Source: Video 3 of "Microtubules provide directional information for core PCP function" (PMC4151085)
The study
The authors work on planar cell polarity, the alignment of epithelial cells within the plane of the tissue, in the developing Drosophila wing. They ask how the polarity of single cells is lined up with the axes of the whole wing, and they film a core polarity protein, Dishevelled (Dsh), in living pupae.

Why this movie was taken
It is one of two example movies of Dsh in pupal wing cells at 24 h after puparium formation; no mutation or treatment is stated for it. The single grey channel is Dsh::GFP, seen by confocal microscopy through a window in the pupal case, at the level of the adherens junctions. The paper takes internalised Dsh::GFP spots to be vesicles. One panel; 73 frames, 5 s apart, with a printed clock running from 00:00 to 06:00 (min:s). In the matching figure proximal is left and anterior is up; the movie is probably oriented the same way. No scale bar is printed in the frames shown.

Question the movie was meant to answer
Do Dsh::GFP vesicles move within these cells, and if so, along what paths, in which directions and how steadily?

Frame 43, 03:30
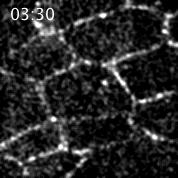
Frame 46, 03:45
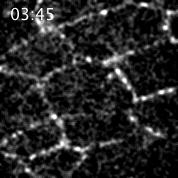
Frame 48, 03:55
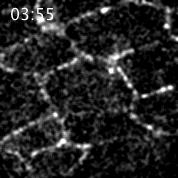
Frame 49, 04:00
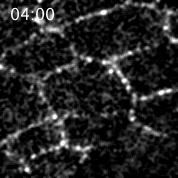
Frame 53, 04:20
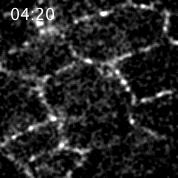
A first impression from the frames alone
Candidate vesicle twice advances slowly toward the distal border, then is found back near its resting site within one frame interval. Seen: the spot creeps toward the border from about 03:10 to 04:05 and again from 04:35 to 05:10. It becomes faint or ill-defined at 04:20 and 05:10, then reappears 12 to 13% of a cell length back at 04:25 and 05:15. Advance and return share one line. Inference: a loaded elastic tether that recoils when a motor lets go, a failed docking attempt, or cargo on a bending microtubule. Ordinary bidirectional transport is not expected to give slow advances and fast returns to one place. The dimming before each return leaves a swap between two vesicles possible.

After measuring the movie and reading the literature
Vesicle twice creeps forward, then jumps back
In one fly wing cell, a spot of the polarity protein Dishevelled twice crept towards a corner of the cell over 35 to 55 seconds and each time was back near its starting place within 5 to 10 seconds, but with one spot and two events the cause cannot be told.

The tests that would show the cause (fast volumes, labelled microtubules, photoconversion, inhibitors) cannot be run on this movie. What follows is a description of two events of one spot, with a ranking of causes.

The cell in Video 3 holds a bright Dsh::GFP spot in its distal half. After the frames were aligned on the cell borders, I followed it through frames 36-73. It creeps forward about 14 pixels over 55 s, holds for 15 s close to the anterior end of the distal border, and in the next 5 s frame is 11 pixels back, with 3 more in the frame after. It then advances 17 pixels in 35 s and returns 10 plus 3 pixels. Out and back lie on one line (off-axis scatter 0.65 px). The first return step is eight and four times the mean advance speed; averaged over both return frames, 5.5 and 2.6 times. Tissue drift does not explain it. So the observation stands, with corrections: the return spans two frames, the path is mainly along the anterior-posterior image axis, the first return overshoots, and the spot is dim rather than missing before each return.

Is it one vesicle? The two sites are never both occupied, and a second spot of 70% brightness would have been seen. But two spots had merged at this site by frame 36, contrast is lowest exactly in the two frames before return, and near-ceiling peaks make matching by brightness weak. A swap or an excursion out of the plane remains possible.

The first reader favoured an elastic tether, failed docking or a bending microtubule, and thought ordinary transport unlikely. I do not accept the last step. The return is only about 0.2 um/s on my approximate scale from Fig. 4B', and purified opposite motors alone give runs, pauses and reversals. The same cell shows an earlier round trip without any snap. A loaded spring predicts a slowing advance: one slows, the other speeds up. Against ordinary transport, both returns are similar and decay alike, which keeps recoil alive; a growing and shrinking microtubule end would also fit.

No clear repeat appears in 2 other Dsh movies, Video 2 and the dsh1 Video 4, though the search was weak.

The paper shows this very spot in Fig. 4B and its overlay, and describes the class as staggered, pausing and often leaving the plane. It scored only net direction, and I found no report of the asymmetry. The closest kinetic match is light-tethered axonal endosomes that stall and recoil, an induced effect in another cell type. I rate this a real but small finding: a new example of a known kind of motion.

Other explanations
1. Elastic recoil of a loaded tether (about 20%). FOR: 2 of 2 returns slow down over two frames, like relaxation; the first advance slows and stalls before release (3.0, 1.5, 1.9, 1.3, 1.1, then -0.7 px per frame). AGAINST: only 1 of 2 advances slows; the second speeds up (1.7, 3.1, 3.5, 4.2 px per frame) until its last step (0.9). The first return overshoots the previous rest site. A recoil cannot be told from a fast run at 5 s sampling.
2. Cargo on a growing and shrinking microtubule end, or on a bending or sliding microtubule (about 15%). FOR: slow growth and fast shortening on one line is what dynamic instability gives; membranes and beads follow tips in vitro (PMC7090928). AGAINST: the advance speed varies more than fourfold. Not testable here: no microtubule marker.
3. Swap of two vesicles through the focal plane (about 15%). FOR: two spots had converged on this site by frames 32-36; contrast is lowest just before each return (2 of 2); the paper says this class of vesicle often leaves the plane. AGAINST: it needs one vesicle to leave and another to appear within 5 s, twice, with no overlap frame. Similar brightness before and after (LoG 31 at frame 44, 32 at 54) is weak evidence, because spot peaks are near the 255 display ceiling.
4. Drift, focus jump, splice or noise (under 5%). Registration, the unchanged border peak in frames 53-54 and 63-64 and spot contrast (LoG 15-32 against a background 99th percentile of 11.4, maximum 15.3) argue against it.
Failed docking is compatible with several of these and is untested: the spot stays about 5 px inside the border line, and fusion cannot be assessed.

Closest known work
Nearest: PMC4674899 (opened). Nanoparticle-loaded axonal endosomes, tethered by intense laser light, gradually stall under dynein and then recoil along the microtubule, repeatedly. Same kinetic shape, with jumps of 0.2-1.4 um covering the roughly 1 um here; differs in being laser-induced, in neurons, at 150 frames per second, with many events and force modelling. What is left as new: two such out-and-back cycles, cause unknown, of a Dsh::GFP spot in an untreated wing cell.
PMC4151085 (opened): same movie; reports staggered, pausing vesicles, not the slow advance with fast return.
PMC10662051 (opened): minimal dynein and kinesin vesicles show runs, pauses and reversals, in vitro.
PMC7090928 (opened): growing and shrinking microtubule tips move membranes and beads in vitro.
PMC4810745 (opened): Dsh::GFP vesicle direction and counts in distal wing and abdomen; passages read report direction bias only. It cites Shimada 2006 and Olofsson 2014, which I did not read (a guessed id in a check was an unrelated paper), so the field is not fully searched.

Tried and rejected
Tissue drift (registered; step correlation -0.10). Identical consecutive frames (none). Loss of focus of the whole field at the returns (border peak unchanged). Visible two-spot coexistence (none; sensitivity by injection in a check, after a sign error made the first version in a check invalid). Motion smear as the cause of dimming: frame 63 is not elongated (FWHM 5.5 by 5.5 px) and frame 53 only mildly (7.0 by 6.0), so not established. Automated event search in Videos 2 and 4: permissive hits not convincing. Return distance against prior extension: meaningless with 2 events. EB1 comet speed comparison not attempted. Two large steps sharing one sign proves little at n = 2.

